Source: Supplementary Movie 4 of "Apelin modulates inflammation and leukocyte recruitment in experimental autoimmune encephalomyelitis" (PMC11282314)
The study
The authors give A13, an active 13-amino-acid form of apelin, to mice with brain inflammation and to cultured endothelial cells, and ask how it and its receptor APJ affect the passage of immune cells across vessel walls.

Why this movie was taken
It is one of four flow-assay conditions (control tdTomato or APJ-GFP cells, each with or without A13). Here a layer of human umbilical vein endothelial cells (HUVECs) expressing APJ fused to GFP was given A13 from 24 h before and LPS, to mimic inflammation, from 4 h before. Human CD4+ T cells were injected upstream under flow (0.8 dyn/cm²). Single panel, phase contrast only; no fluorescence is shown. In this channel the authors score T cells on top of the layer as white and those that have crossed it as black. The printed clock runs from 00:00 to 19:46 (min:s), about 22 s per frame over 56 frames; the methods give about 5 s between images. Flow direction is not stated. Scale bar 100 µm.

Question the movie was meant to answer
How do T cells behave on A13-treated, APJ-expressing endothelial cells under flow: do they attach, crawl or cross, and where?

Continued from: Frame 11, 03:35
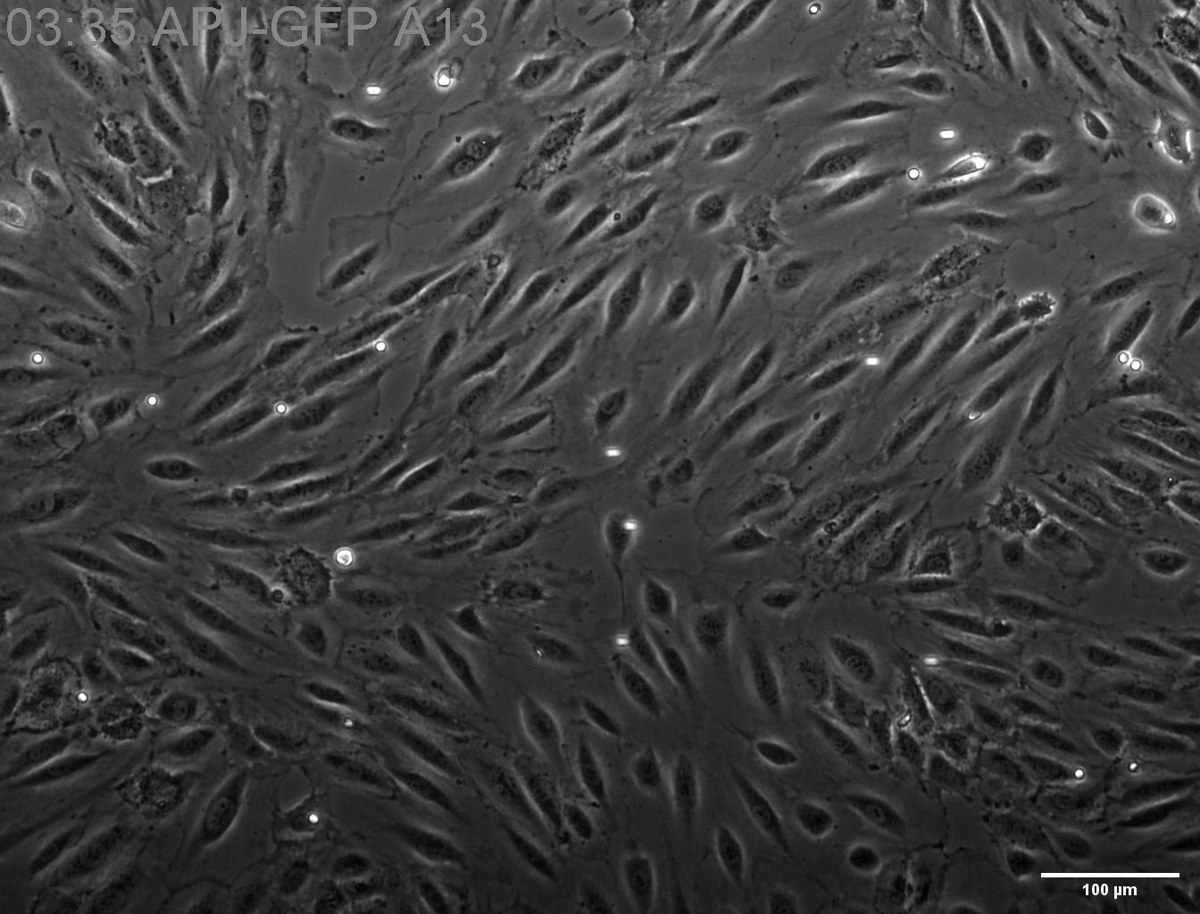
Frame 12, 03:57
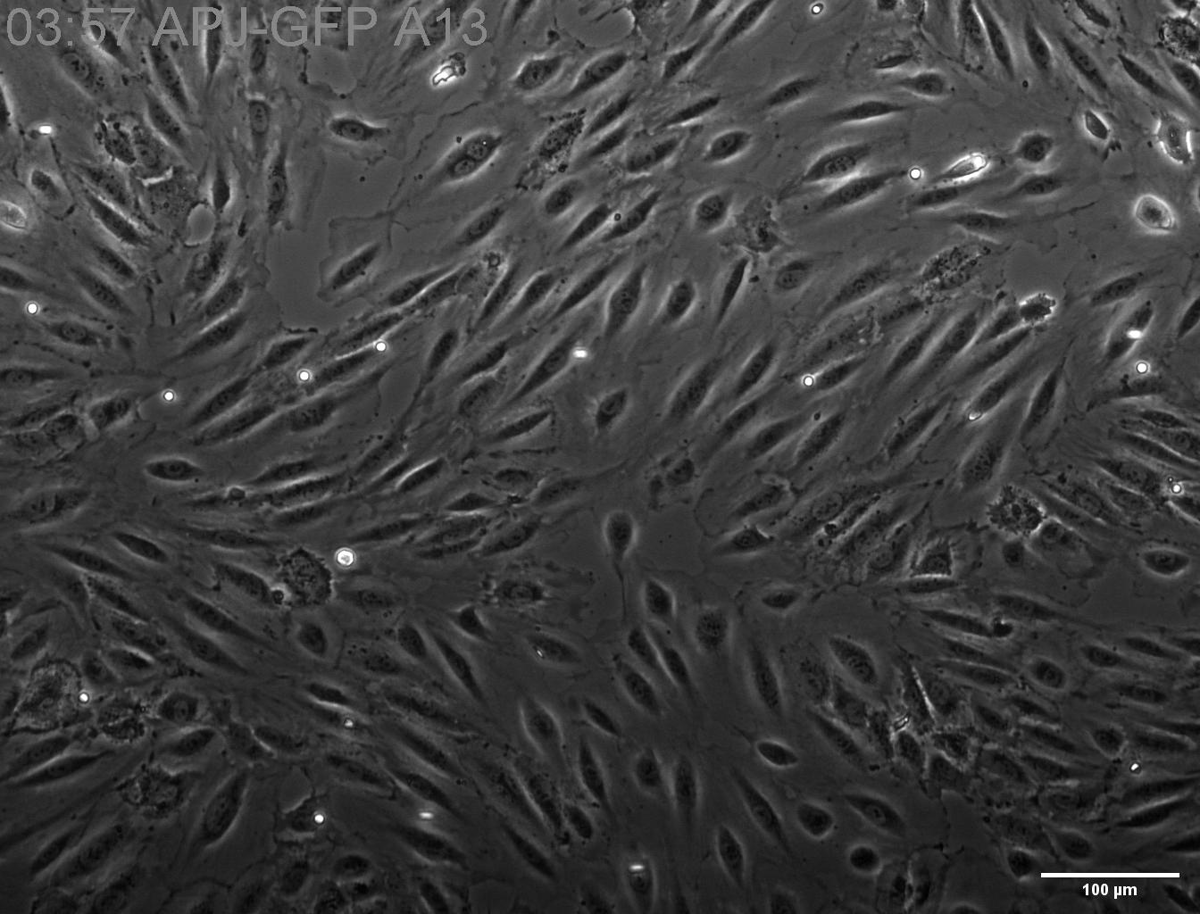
The T cells are splitting more clearly into firmly held cells and loosely held ones, and one may already be crossing. The large round cell, one small cell beside a bright HUVEC edge and several others keep their sites within about 1-2 µm, as expected if LFA-1 or VLA-4 bonds resist the shear. Others slip about 4-11 µm, again mainly the same way along the flow axis, which supports drag by flow over crawling. Some have gone, including one of the close pair.

All three cells that darkened at 03:14 are still dark 43 s later. Two look spread or ringed and have probably flattened on top. The third, at the tip of a HUVEC body, is now compact and almost uniformly dark, with only a bright speck left at its edge. In similar assays, lasting uniform darkness marks a T cell beneath the endothelium, whereas flattened cells look uneven and can brighten again (PMC9254146). This is the first credible crossing, if it stays dark. The cell that landed on the rounded HUVEC has also dimmed.

The large irregular body has become longer and lost its round bright part; it may be a polarising T cell or a clump. Away from any visible T cell, a smooth pale oval between HUVECs has grown to about 30 µm long, probably a bleb, vacuole or small gap.

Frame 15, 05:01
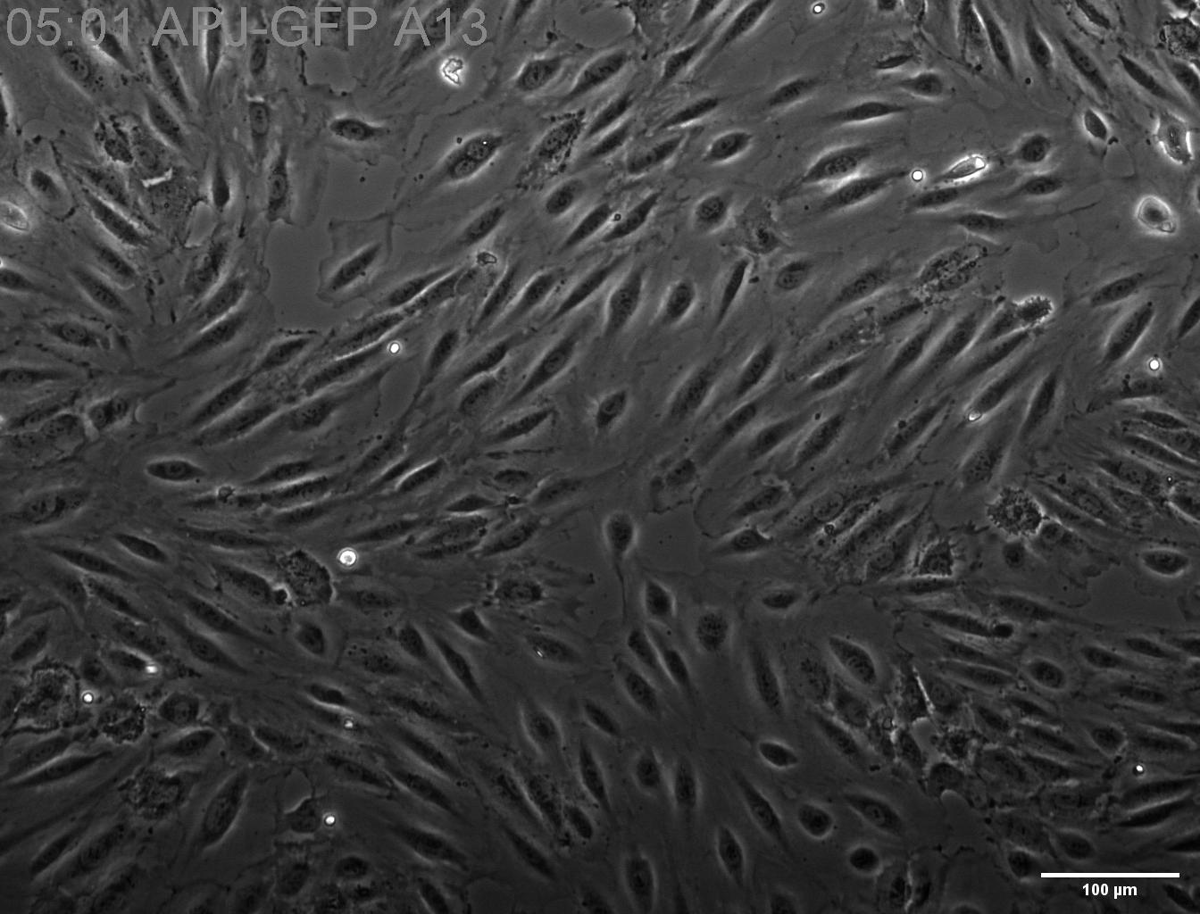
The T cells' weak contacts are being cleared while a small set holds, and the first plausible active crawling has appeared. Few streaks remain and most recently landed round cells have gone, so delivery is falling and shear keeps removing cells with too few bonds. The large round cell and one beside the bright HUVEC edge hold within about 2 µm. Others slip 3 to 10 µm, all the same way, so drag is still likely.

Two darker, ring-like bodies with little halo behave differently. One, along a HUVEC margin, moves about 8 µm over successive frames in the opposite direction; another moves about 4 µm the same way and becomes angular. If the slippage marks the flow, these are probably flattened T cells crawling upstream at roughly 4 to 8 µm/min. In other work, CD4+ T cells on HUVECs first crawl upstream, using LFA-1 on ICAM-1 (PMC6527389). They are probably still on top.

The cell that became compact and uniformly dark at a HUVEC tip does not brighten again or move, which strengthens it as a crossed cell.

The large irregular body keeps refolding, more like a loosely held clump than a polarising T cell. The pale oval persists without a visible T cell entering it.

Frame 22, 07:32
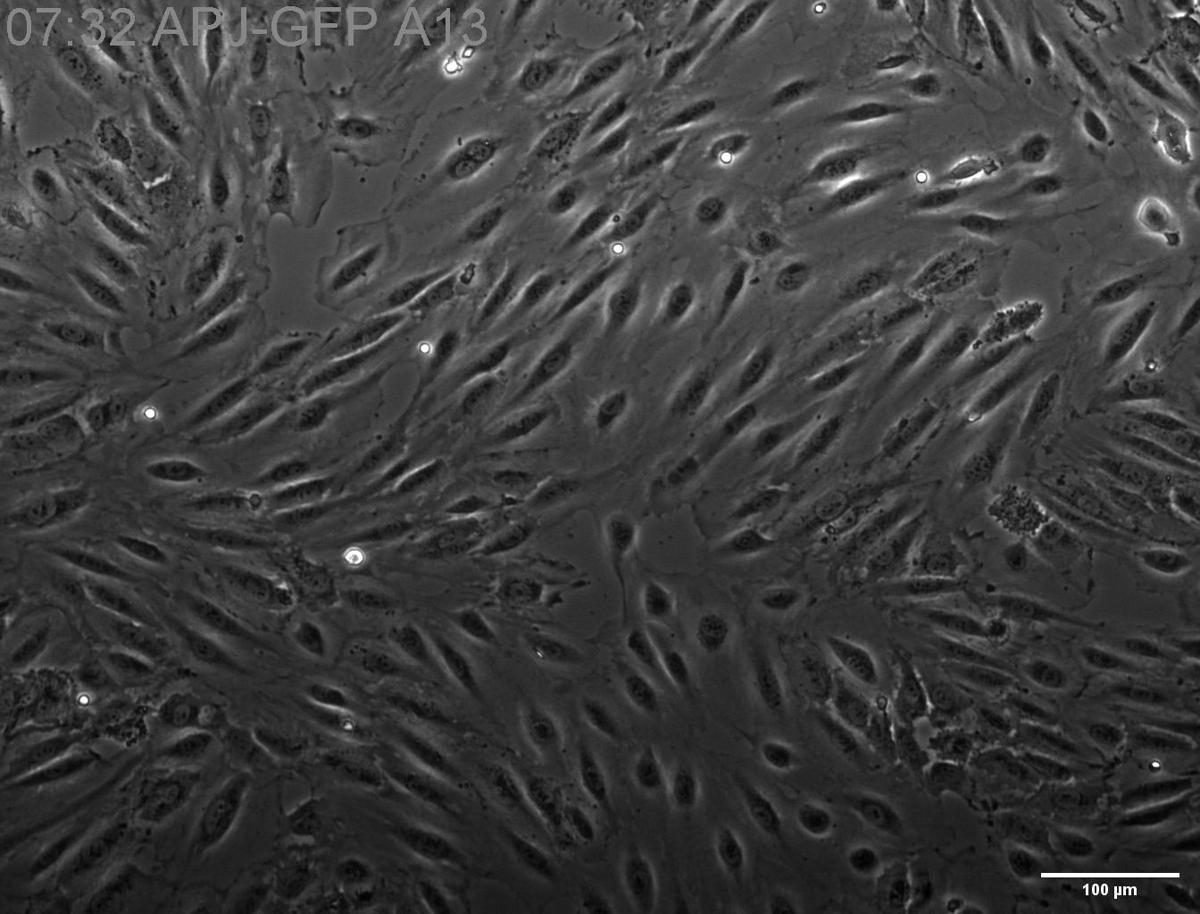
Three firmly held T cells now lose their brightness at HUVEC edges, the change expected of spreading or crossing. The one that dimmed on a rounded HUVEC emerges at its edge from 05:23 as a dark, angular body. The one held for over three minutes on a contracted HUVEC's tip turns dark between 06:49 and 07:11 and pushes a lobed process past the tip. A third, held since about 03:35, is by 07:32 a small bright spot within a dark rim, as if passing through a narrow opening. The first two have protrusions, which suits crawling on top as well as crossing.

New cells are captured stepwise. One newcomer covers about 120 µm, then 50 µm, then only 7 µm over successive 21-22 s intervals; another covers 47, 31, then 3 µm. This fits rolling on selectin or VLA-4 bonds until integrins take over. All move the way loose cells slipped, strengthening that reading of flow direction. An earlier cell slides about 20 µm, then holds for over a minute, and the large round cell shifts about 5 µm.

The two low-halo crawlers move at roughly 7-9 µm/min. One goes partly upstream, but the one along the HUVEC margin now goes downstream, so my upstream bias does not hold. The pale oval shrinks and has closed by 06:49, so the sheet probably resealed there.

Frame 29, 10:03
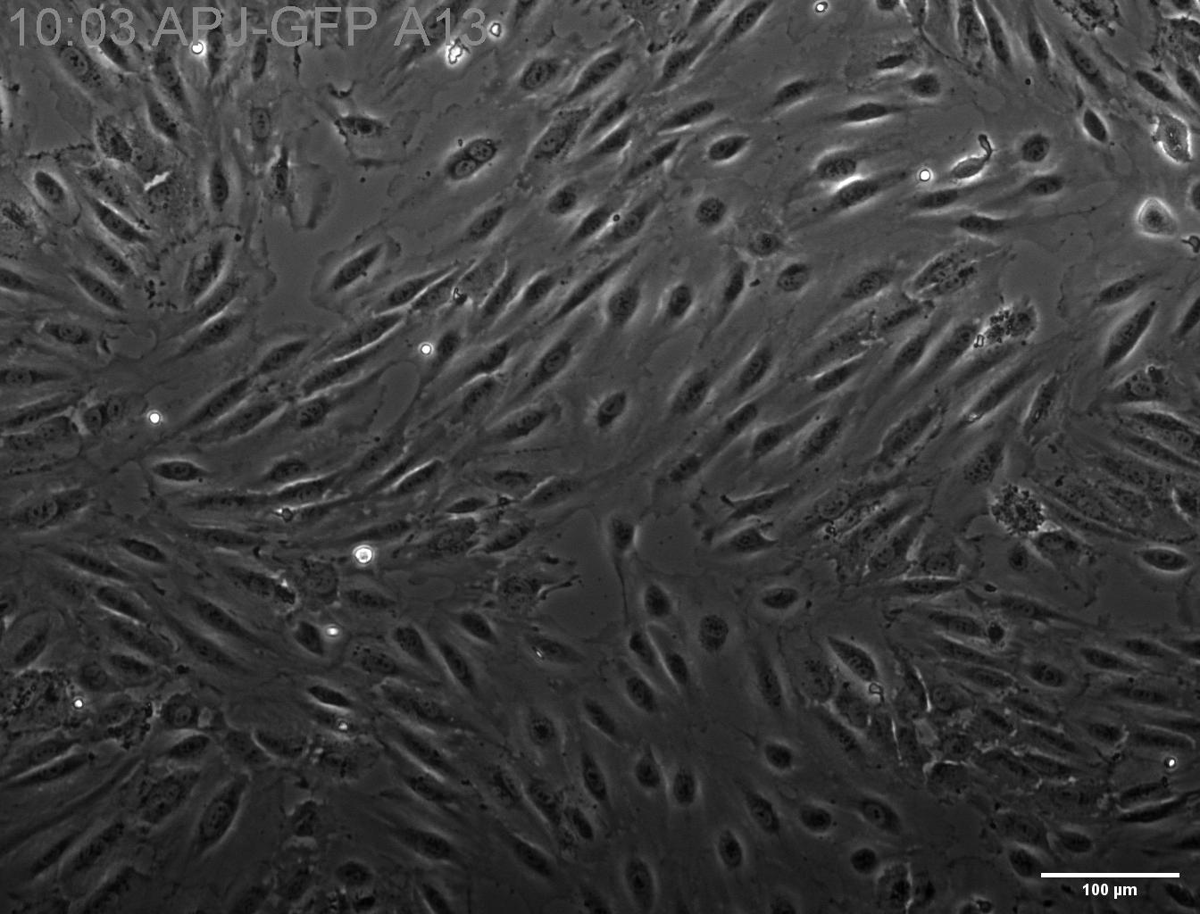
At least one T cell now appears to be squeezing through the endothelium. The cell that had shrunk to a bright spot by 07:32 keeps changing: the spot dwindles to a dot while a smooth, uniformly dark body grows beside it, next to a HUVEC nucleus. At 10:03 the low-halo cell that crawled partly upstream begins the same change at a HUVEC margin, where a dark lobe appears beside its bright-centred part. A shrinking bright part feeding a growing dark part is what passage through a junction or pore should look like, although depth is not seen directly.

The cell on the contracted HUVEC's tip instead extends about 20 µm as a thin, dark process still attached there. Its landing and darkening were visible, so this is a polarised T cell rather than endothelial membrane. The one from the rounded HUVEC crawls off downstream, and another low-halo cell advances roughly 20 µm along a HUVEC margin.

On the surface, two bright cells hold within about 2 µm, including the one beside the bright HUVEC edge. The large cell slips about 7 µm downstream, two others are gone within 22 s, and a newcomer slows from about 0.5 to 0.3 µm/s. One round cell shifts about 4 µm upstream, which drag cannot explain. Some HUVECs have ragged margins, and a granular cell is fragmenting.

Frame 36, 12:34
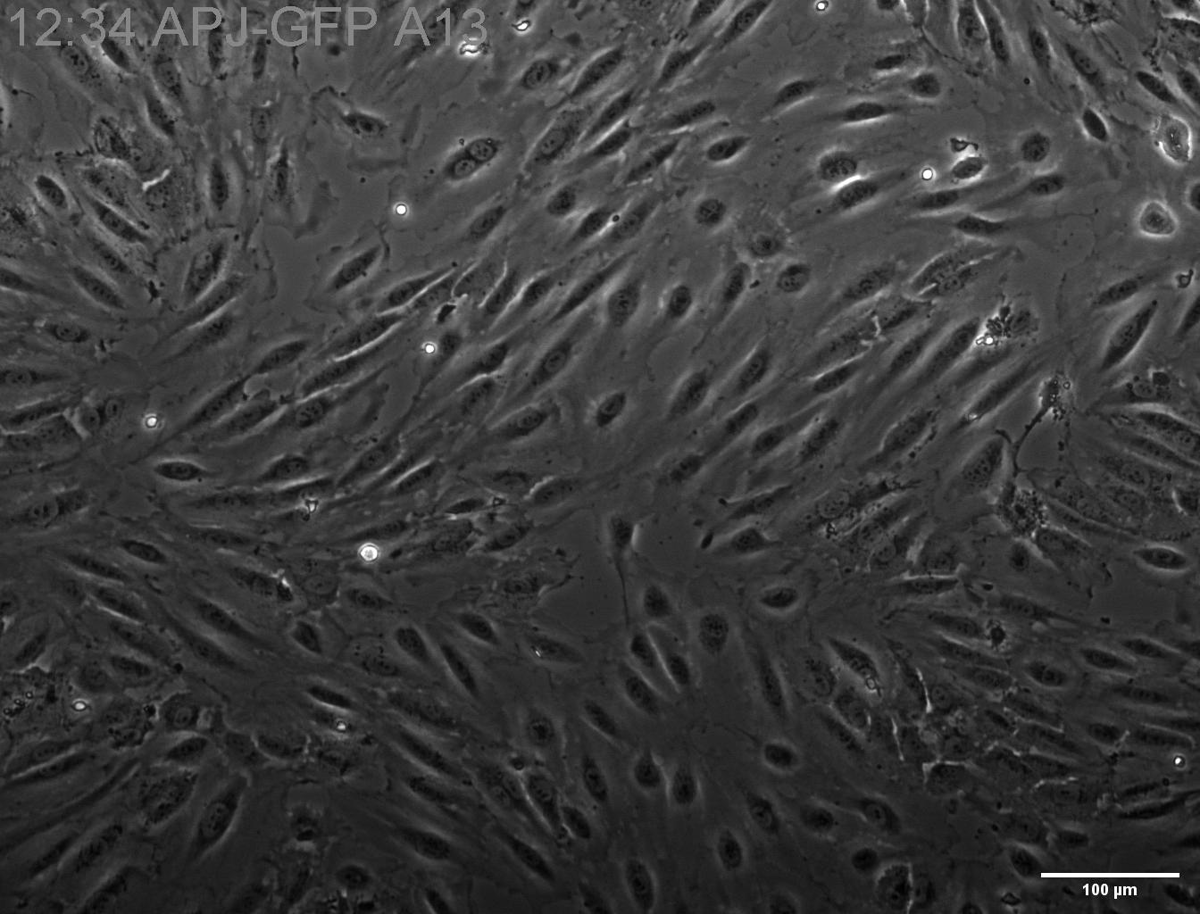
A T cell completes the clearest crossing so far. In the cell that began to change at 10:03, the bright part shrinks away by 11:30, leaving a compact, uniformly dark body that shifts roughly 12 µm, partly upstream, between HUVECs. It can be followed from its bright landing at 02:52 through several minutes of crawling, so arrest, spreading, crawling and probable crossing are visible in one cell. The dark cell beside the HUVEC nucleus also loses its last bright dot.

The elongated cell on the contracted HUVEC's tip pulls itself away: its body gathers about 10 µm from the anchored end while the tail thins and is nearly free by 12:34. A tail held back while the front advances suits a polarised, crawling T cell. The low-halo cell on the HUVEC margin advances about 13 µm in 45 s, then nearly stops and turns angular.

Slow travel does not guarantee arrest. One newcomer drifts about 20 µm in one interval, then lies about 155 µm downstream in the next; if it is the same cell, its few bonds broke. The cell beside the bright HUVEC edge and two others hold within about 3 µm, while the large cell slips about 4 µm.

One spindle-shaped HUVEC collapses into a granular body between 11:30 and 12:13, leaving a thin strand, probably a retraction fibre.

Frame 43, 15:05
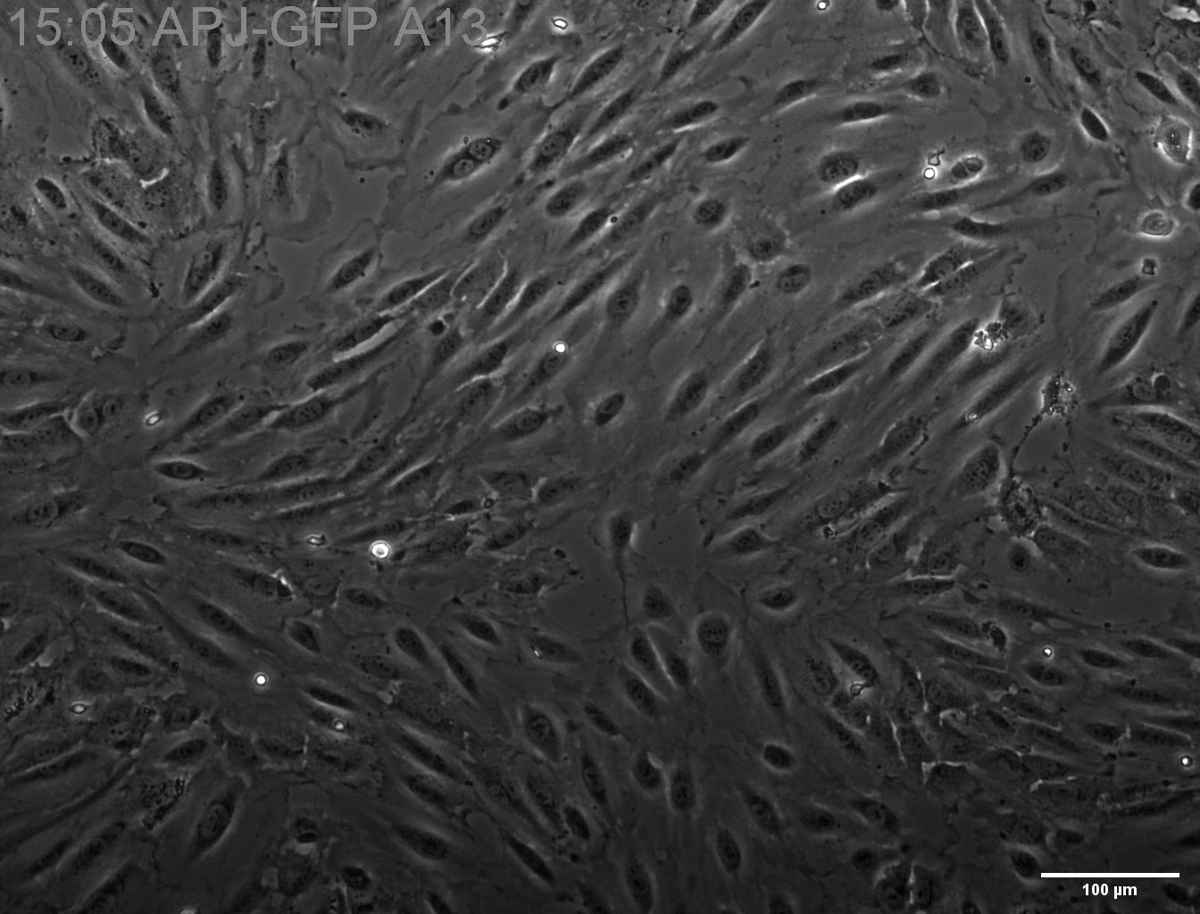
Several T cells now crawl actively, in directions that flow cannot explain. One low-halo cell shifts about 24 µm mainly across the flow, mostly between 13:18 and 14:22, while changing shape. The cell from the contracted HUVEC, its tail now free, moves about 21 µm mainly upstream until it lies beside the held cell at the bright HUVEC edge. The one from the rounded HUVEC has turned back and covers about 30 µm upstream and across. These are probably polarised cells moving by actin-driven protrusion on integrin bonds. They have tails and uneven contrast, so they are probably on top of the layer despite having darkened.

The crossed cell looks different. It stays compact and uniformly dark, drifts about 13 µm across and slightly upstream, then nearly stops. Nearby, a pale space between HUVECs widens to about 45 µm long, perhaps a margin retracting; no T cell visibly enters it.

Even settled adhesion remains reversible. One round cell holds past 13:39, then is gone; by 14:01 a similar cell sits about 90 µm directly downstream and holds. Release and recapture is likely, though replacement is possible. The large cell slips mainly after 14:44, and a newcomer slows from about 0.7 to 0.5 µm/s.

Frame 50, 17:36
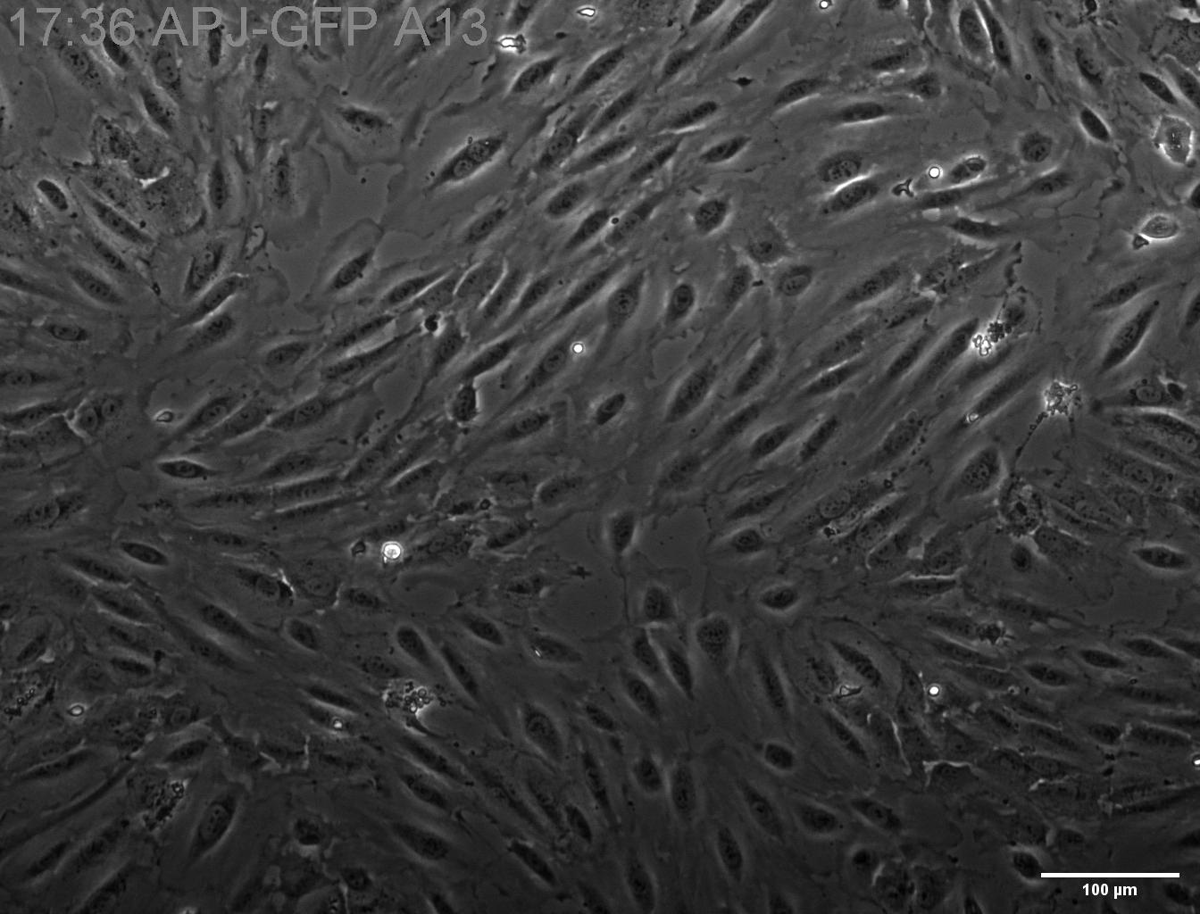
T cells keep crawling, and one more cell darkens, but it is a weak crossing candidate. The low-halo cell upstream of the large round one loses its bright centre within 22 s of 15:05, then stays dark while travelling about 30 µm, mostly downstream, through the ragged HUVECs. It has dimmed and brightened before and remains angular, so flattening on top explains this as well. The earlier compact, uniformly dark cells have not brightened, and remain the better candidates. The cell from the contracted HUVEC moves about 31 µm upstream and across, past the held round cell without displacing it, at roughly 12 µm/min.

Another T cell shows repeated weak adhesion. If one cell is involved, it travels about 165 µm and then 250 µm in successive intervals and stops at 15:49 against a polarised T cell. It stays in contact until 17:15, then reappears about 60 µm downstream, so an attached T cell can briefly catch another. The large cell and a central cell slip 8-13 µm, while the one by the bright HUVEC edge barely moves.

Two HUVECs fail without visible T-cell contact: one rounds up, opening space beside it, and another becomes granular and blebbed around 16:53, probably dying. Such openings could ease passage whatever A13 does.

